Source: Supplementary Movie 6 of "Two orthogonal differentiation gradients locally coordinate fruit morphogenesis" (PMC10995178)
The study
The authors image the developing Arabidopsis thaliana gynoecium (female organ of the flower) live at cellular resolution, and use mutants and a chemical treatment to ask how growth and differentiation are coordinated between its tissues.

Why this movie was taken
It shows the crc-1 spt-12 double mutant, known from earlier work to have only partly fused carpels, no style identity and a less active carpel margin meristem. Sepals, petals and stamens were removed and one side of the organ was imaged by confocal microscopy every 24 h; in-between frames are probably interpolated (not stated). Cell outlines come from a membrane marker (most likely myr-TdTomato) and were segmented in MorphoGraphX. Single panel. Colour is area expansion of each cell, the percentage increase in its area (daughters included) between imaging times: blue 0%, red 100% (label in frame). Grey cells carry no growth colour. Printed clock 0.0 to 144.0 h; scale bar 100 µm.

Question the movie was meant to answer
How is cell growth distributed over the surface of this mutant organ, and does that distribution change with time?

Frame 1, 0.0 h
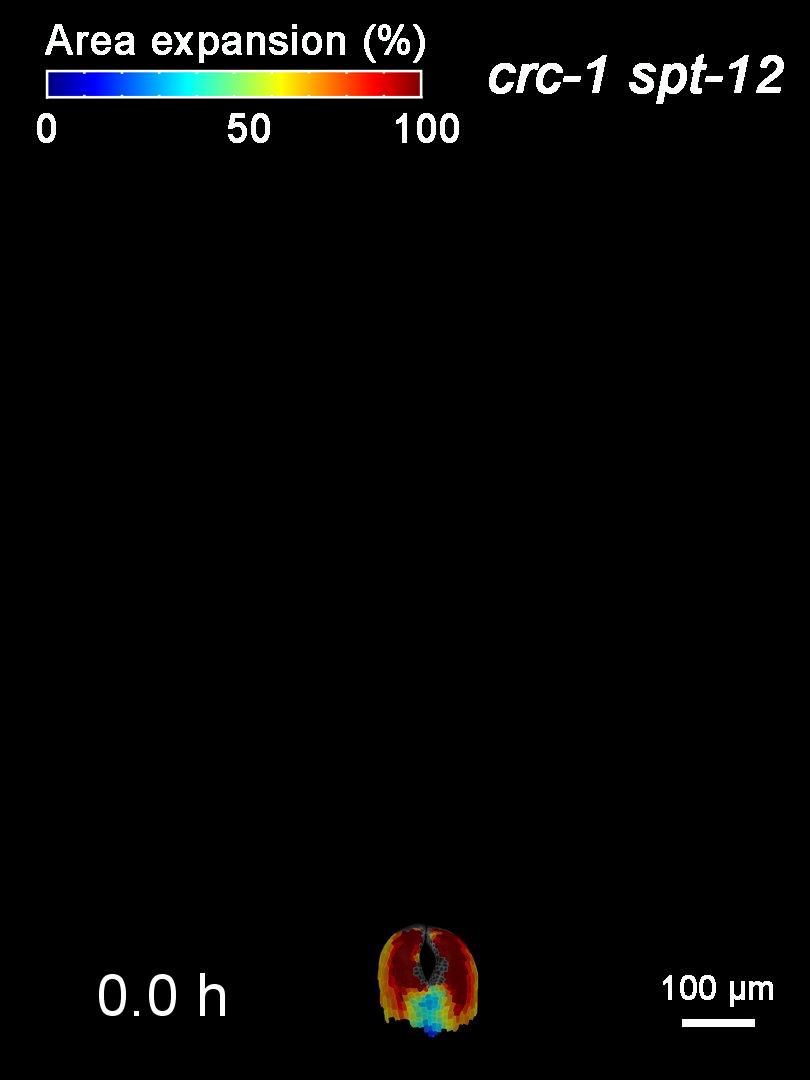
The Arabidopsis gynoecium normally forms from two carpels that arise joined as a tube. Their lateral walls become the valves, while the medial margins between them house the carpel margin meristem, which builds septum, placenta and ovules. The tip closes and differentiates into a radial style topped by stigma. CRABS CLAW, a YABBY protein, and SPATULA, a bHLH protein, promote this margin activity, fusion and style fate; without both, the carpels fuse only at their base (PMC6019494). The movie asks where this epidermis still grows, and when.

The organ is still a young bud, roughly 140 µm wide and 150 µm tall, and growth is already unequal. The two carpels flank an open medial cleft and nearly meet at the tip. Cells on both sides of the cleft are at or near the top of the scale, so they at least roughly double in area over what must be the coming interval; saturation hides any higher rates. The outer flanks grow more moderately, and the fused medial base below the cleft expands least, roughly 20-35%. This could be early maturation of the base, but in this study's wild-type movie a medial band, where the replum forms, also lags the valves, so medial identity is the likelier reason. Cells lining the cleft and at the extreme tip carry no growth value.

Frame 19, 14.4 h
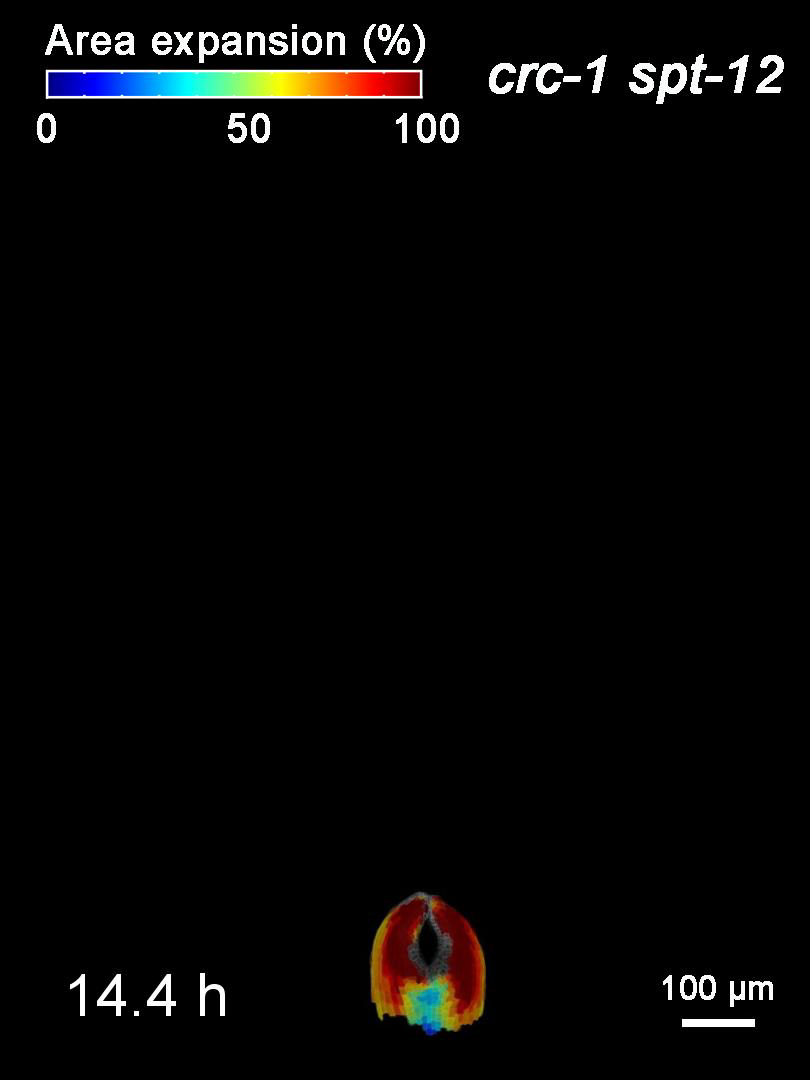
The gynoecium is growing mainly along its length: it rises from roughly 155 to 195 µm while widening only from about 140 to 160 µm, turning a blunt dome into a more pointed bud. The fast-growing carpel walls beside the cleft supply most of this increase, whereas the slow medial base adds little, so the cleft and tip are carried upward. Underneath, turgor probably stretches walls that yield more readily lengthwise than around the girth, perhaps because cellulose laid down along cortical microtubules reinforces the girth; division would keep cells small, but neither process is resolved here.

The cleft stays open and lengthens slightly while the surrounding tissue enlarges, so rapid carpel growth alone does not seal the margins, consistent with impaired fusion. The growth pattern itself is unchanged, as expected before the next 24 h imaging point: these intermediate shapes are probably interpolated, so they show no new change in rates. The tip and cleft lining still lack growth values, leaving margin activity unmeasured.

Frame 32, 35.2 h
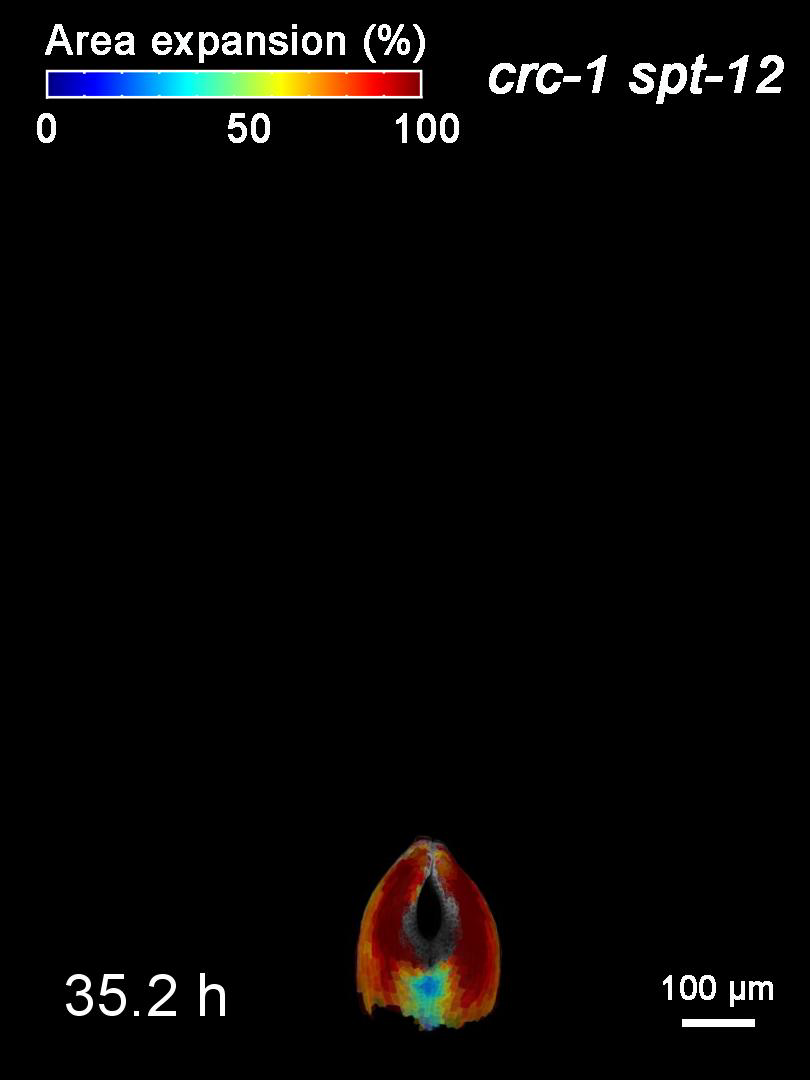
The mutant carpels keep growing fast well past the first day, and growth spreads sideways. The lateral flanks climb from moderate to roughly 70-85% expansion, while the walls beside the cleft stay near the top of the scale. The organ lengthens from about 195 to 265 µm and widens from about 160 to 200 µm, so girth now contributes more than before. The shift appears after 24 h, so it probably reflects the next measured interval; its gradual onset may be blending between maps.

The slow zone stays medial, but its minimum now lies partway up, between the cleft and the lowest edge. Because lateral cells at the same height grow faster, a simple base-first maturation gradient fits less well; medial identity probably restrains growth.

Some apical cells now carry values, mostly moderate to high, so the tip has not stopped expanding. The cleft opening enlarges about 1.4-fold in length and width, from roughly 63 by 26 to 88 by 37 µm, at least keeping pace with the organ. The carpels therefore carry their unfused margins apart as they grow instead of closing them, although they still meet at the tapering tip. The cleft lining remains unmeasured.

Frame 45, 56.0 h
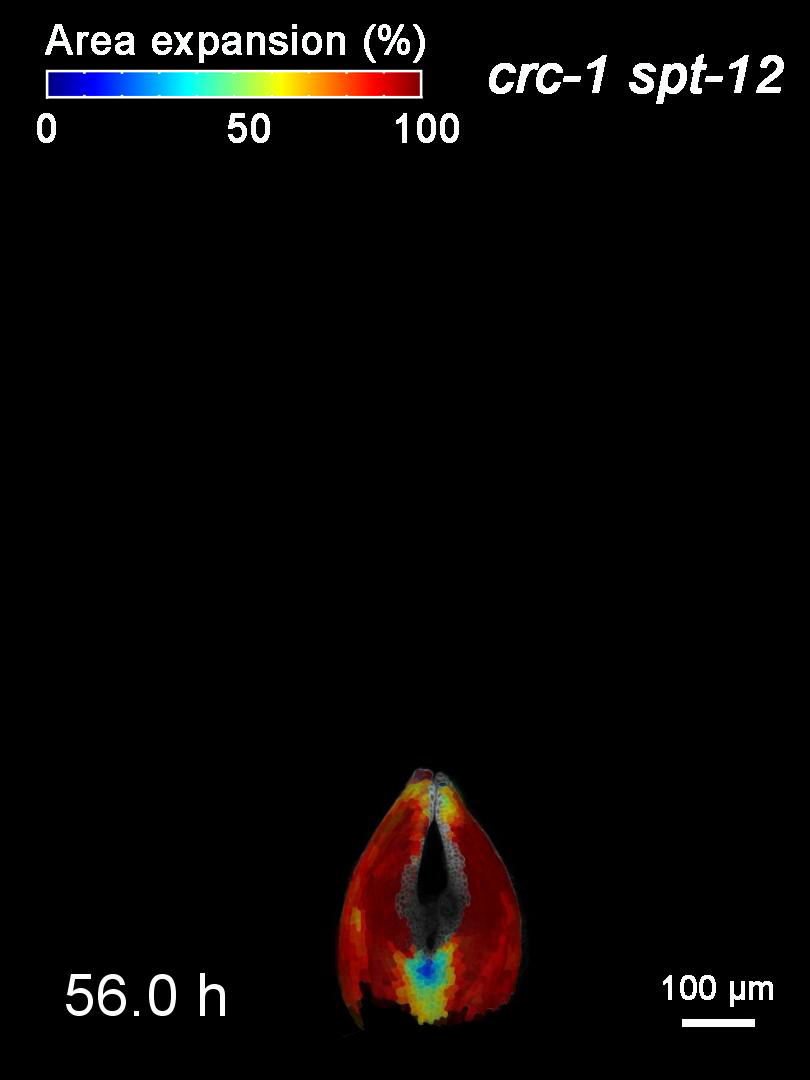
The carpel walls reach almost uniformly fast growth: by about 48 h the flanks have joined the walls beside the cleft near the top of the scale, apart from a small slower patch on one flank. The organ lengthens from about 265 to 350 µm and widens from about 200 to 255 µm, so the early lengthwise bias has nearly gone. The walls probably yield in both directions now, swelling the ovary region.

Two medial zones lag. The base keeps its minimum near 15-20% just below the cleft, supporting local, medial restraint. A slower zone, roughly 45-65%, borders the seam just below the apex; it could be early maturation despite lost style identity, or a property of the medial margin. The extreme tip of one carpel was fast in the map reached at 48 h but has begun to fade toward lower values, so tip growth at 56 h is uncertain.

Tissue of small cells now rises on the cleft floor as a rounded bump beside one margin, probably margin or placental tissue, so some medial outgrowth persists. Above it the opening lengthens but begins to narrow. The two tips stay separated by a groove, consistent with defective fusion.

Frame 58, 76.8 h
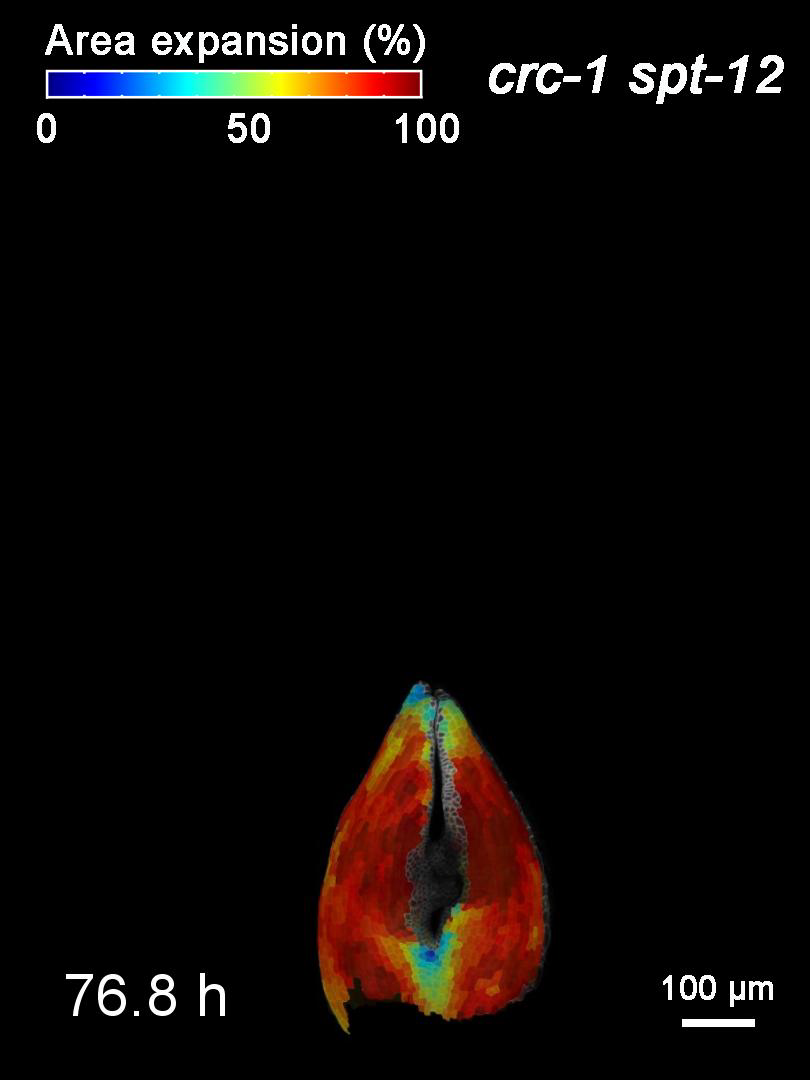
Growth has dropped sharply at the apex. The measured extreme tip of one carpel falls to roughly 20-30% in the map reached at 72 h; slow and intermediate cells extend below it on both carpels, grading into walls still near the top of the scale. Because the same map was held at 0 and 24 h, each later map probably summarises the day before it, which places this slowing between 48 and 72 h. It is no longer confined to the seam. The tip-to-body gradient suggests maturation beginning apically, perhaps as walls stiffen and division declines, and shows that apical slowing can occur without normal style identity.

Below it, the ovary region continues enlarging: the organ lengthens from about 350 to 460 µm along the midline and widens from about 255 to 320 µm. The medial base stays slow, and its slower zone now reaches up one edge of the cleft.

The small-celled tissue on the cleft floor has grown into a mass filling much of the cleft, leaving only a small gap beneath it. Above, the carpel margins draw together and reduce the opening to a slit. Swelling walls may push them inward, but a visible seam remains, so this is approach rather than demonstrated fusion.

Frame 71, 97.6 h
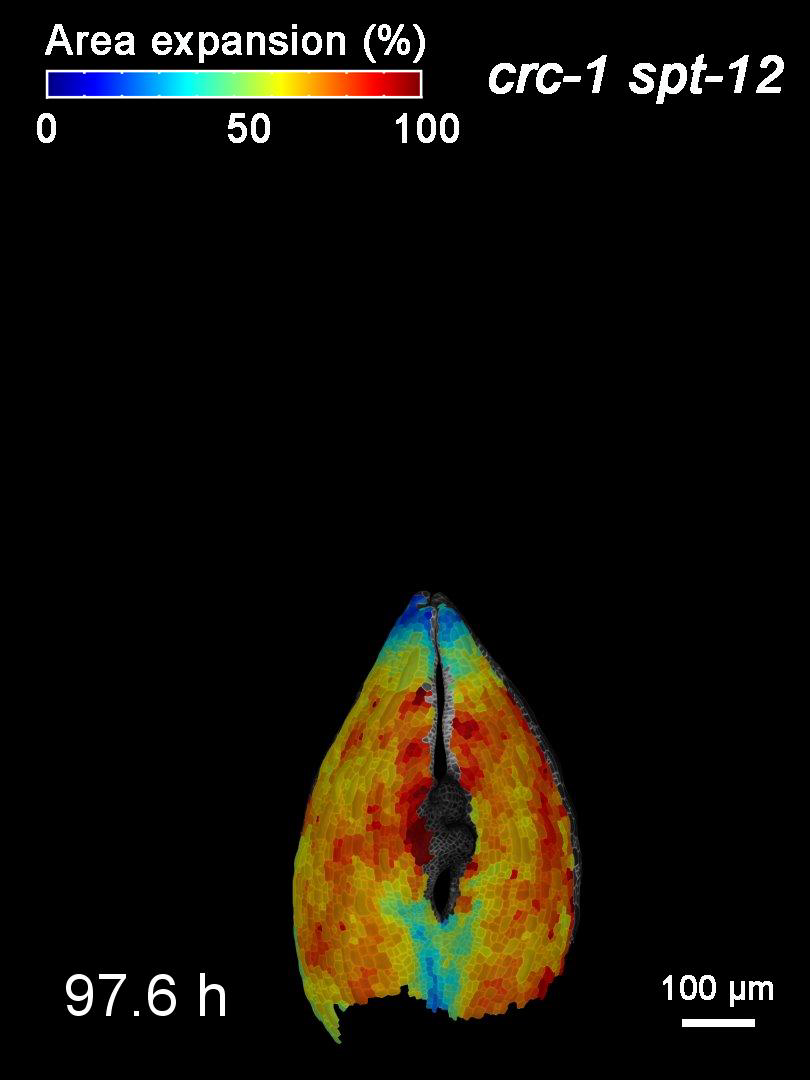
Growth slows across the whole organ, not just at the tip. The carpel walls fall from near the top of the scale to mostly 65-75%, and both tips drop to roughly 20-30%, with the slow zone spreading downward. The apical gradient persists on both carpels, strengthening the case for tip-first maturation. This map, reached at 96 h, probably summarises 72-96 h; the gradual change on the way was blending.

The walls also become patchy: cells beside the cleft and along one outer flank still approach 100% while neighbours lag, perhaps because they leave the fast phase at different times. The organ still lengthens from about 460 to 575 µm along the midline and widens from about 320 to 395 µm, so growth stays nearly even in both directions.

The medial base remains slow, but its minimum now lies at the lowest visible edge, so slowing is not fixed just below the cleft. The mass of small cells now bulges in the cleft as two rounded swellings between the carpel margins. It may be placental or ovule-like tissue from inside, or outgrowth of a margin itself; the cells bordering it on one carpel are among the fastest, which suits a margin origin.

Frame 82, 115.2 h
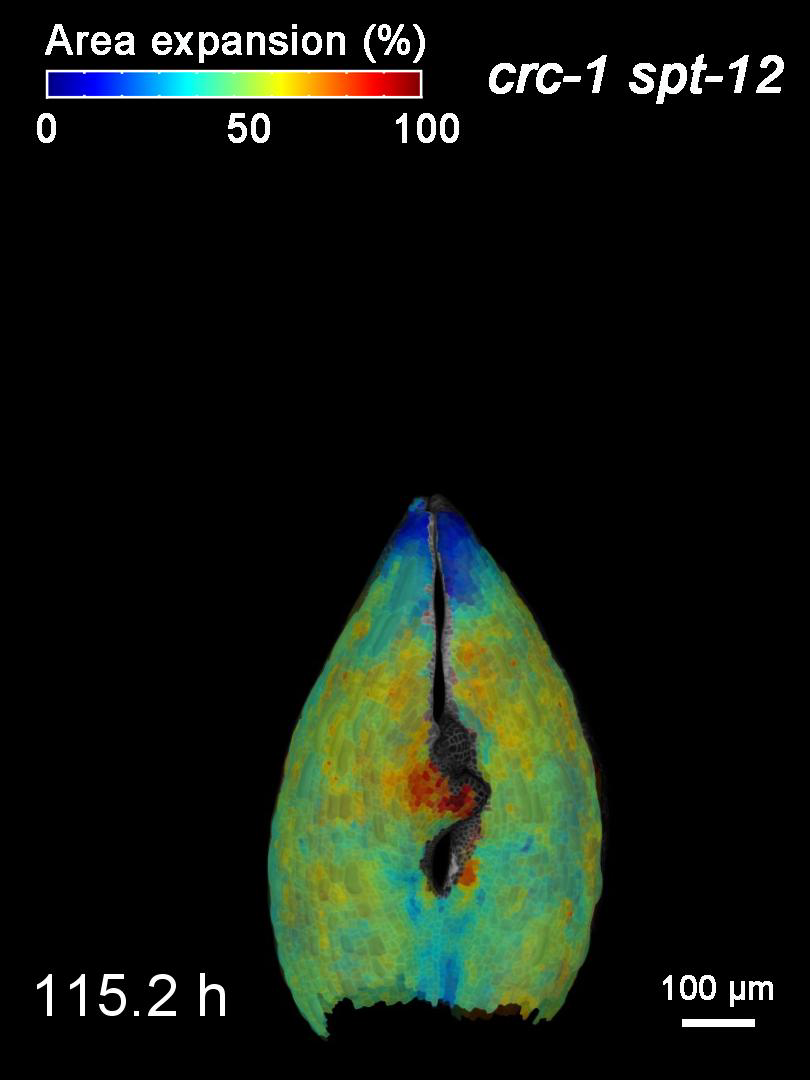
The carpel walls continue to slow, leaving the fastest growth at the cleft margins. After 96 h, as the next 24 h map blends in, most wall cells fall from 65-75% to about 40-60%. The upper-middle ovary stays fastest among the walls and the lower flanks are slower. The tips drop below about 20%, and the slow zone runs farther down one carpel beside the seam, extending the apical maturation gradient. The medial base stays low, but contrasts less because its neighbours have slowed.

Midway along the cleft, cells of one margin remain at roughly 75-100%, and some previously unmeasured cells of the protruding lobe now carry similar values. A smaller patch at about 80% borders the lower cleft on the opposite carpel. The lobe appears continuous with the first margin, so at least part of it is probably marginal outgrowth, perhaps placenta- or ovule-like, suggesting that margin activity is reduced rather than absent. In spt single mutants, too, the carpel margin meristem has fewer cells rather than none (PMC5400277). The lobe reaches the opposite carpel, constricting the cleft without demonstrating fusion.

The organ still enlarges, from about 575 to 695 µm along the midline and from 395 to 460 µm wide.

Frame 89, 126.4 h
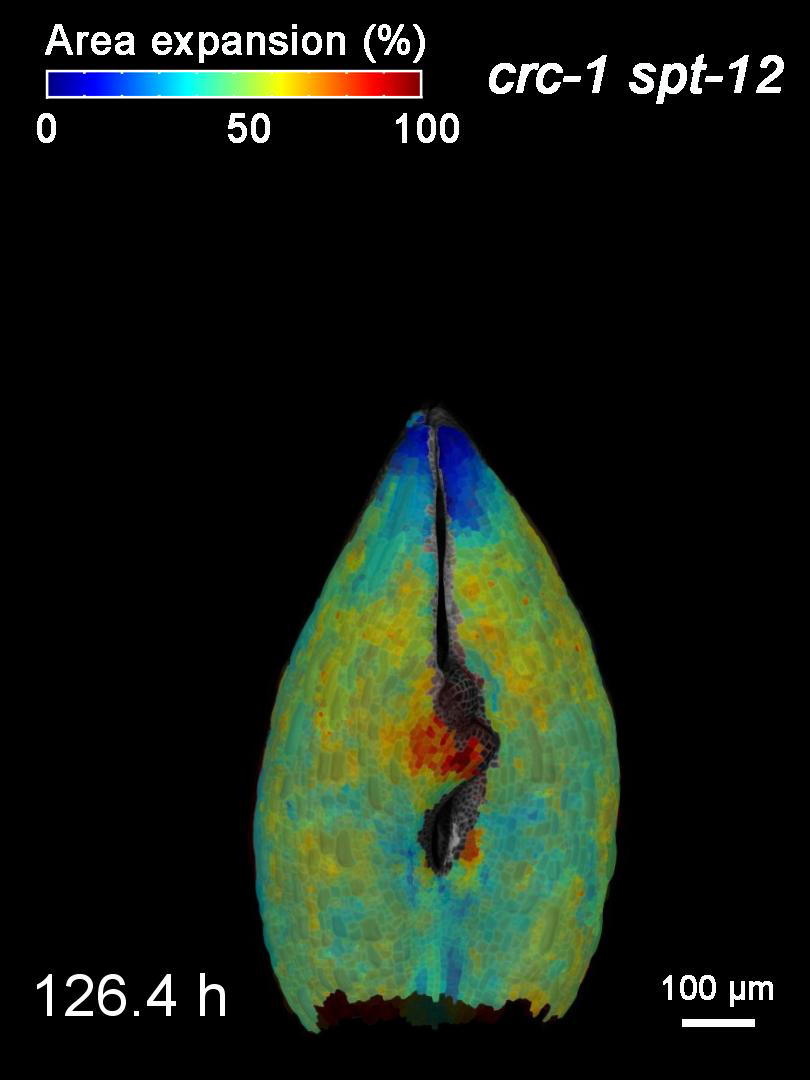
The gynoecium begins to lengthen faster, by expansion below an almost inactive apex. From 115 to 126 h the distance from the cleft floor to the tip grows from about 545 to 640 µm, rising from roughly 6.5 µm/h before 120 h to 9 µm/h after, while the width only goes from 460 to 505 µm. Walls may again be yielding preferentially along the organ axis. Interpolation hides the exact moment, but the difference between intervals should be real.

The growth map still shows walls at roughly 40-60%, fastest in the upper-middle ovary. It was reached at 120 h and probably summarises 96-120 h, so it cannot yet report the quicker elongation. The slow cap beside the seam, mostly below 20%, contributes little, so the tips are probably carried upward passively, which fits early apical maturation without style identity.

The margin beside the lobe remains near 75-100%, and the smaller fast patch bordering the lower cleft on the opposite carpel persists near 80%. Residual margin activity on both sides is plausible. The lobe still abuts the opposite carpel, and the slit above it elongates without sealing.

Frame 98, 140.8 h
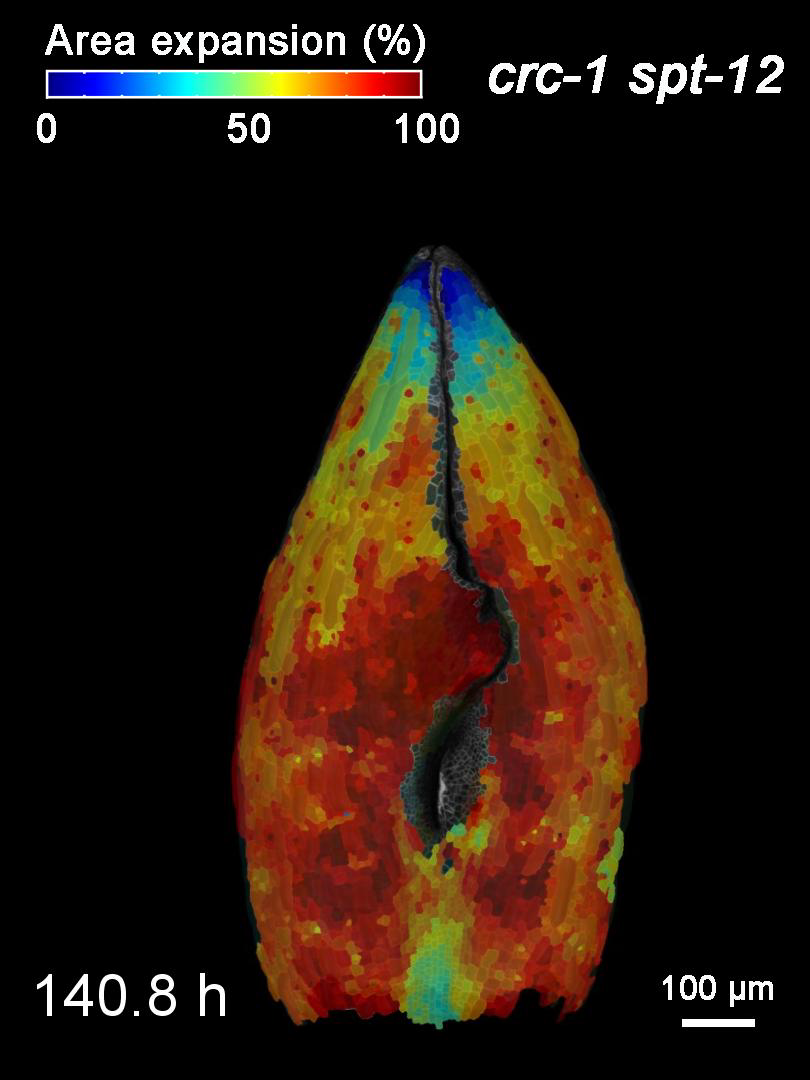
The ovary walls re-enter rapid growth, so the earlier fall in wall growth was a dip and not the end of their growth phase. Most cells of the lower and middle ovary rise from roughly 40-60% to 80-100%. From 126 to 141 h the cleft floor-to-tip distance grows from about 640 to 835 µm while the width only goes from about 505 to 570 µm, so the lengthwise bias is back, and the rate map, now dominated by the interval after 120 h, agrees. Walls probably yield mainly along the axis. In this study's wild-type movie valve growth also dips at 120 h and rises by 144 h, more mildly, so such a dip need not be caused by the mutations.

Growth now grades down to below about 15% at the tips. The slow zone beside the seam shrinks as its lower cells recover to roughly 25-45%, so only the extreme apex still looks arrested. The medial base also lags, at about 40-55%. Scattered small, round cells outpace their upper-wall neighbours; they may be stomatal precursors on their own schedule.

The lobed margin, now measured over most of its surface and near 100%, bulges against the opposite carpel. The upper slit narrows, but the lower cleft remains open, so fusion is still not shown.

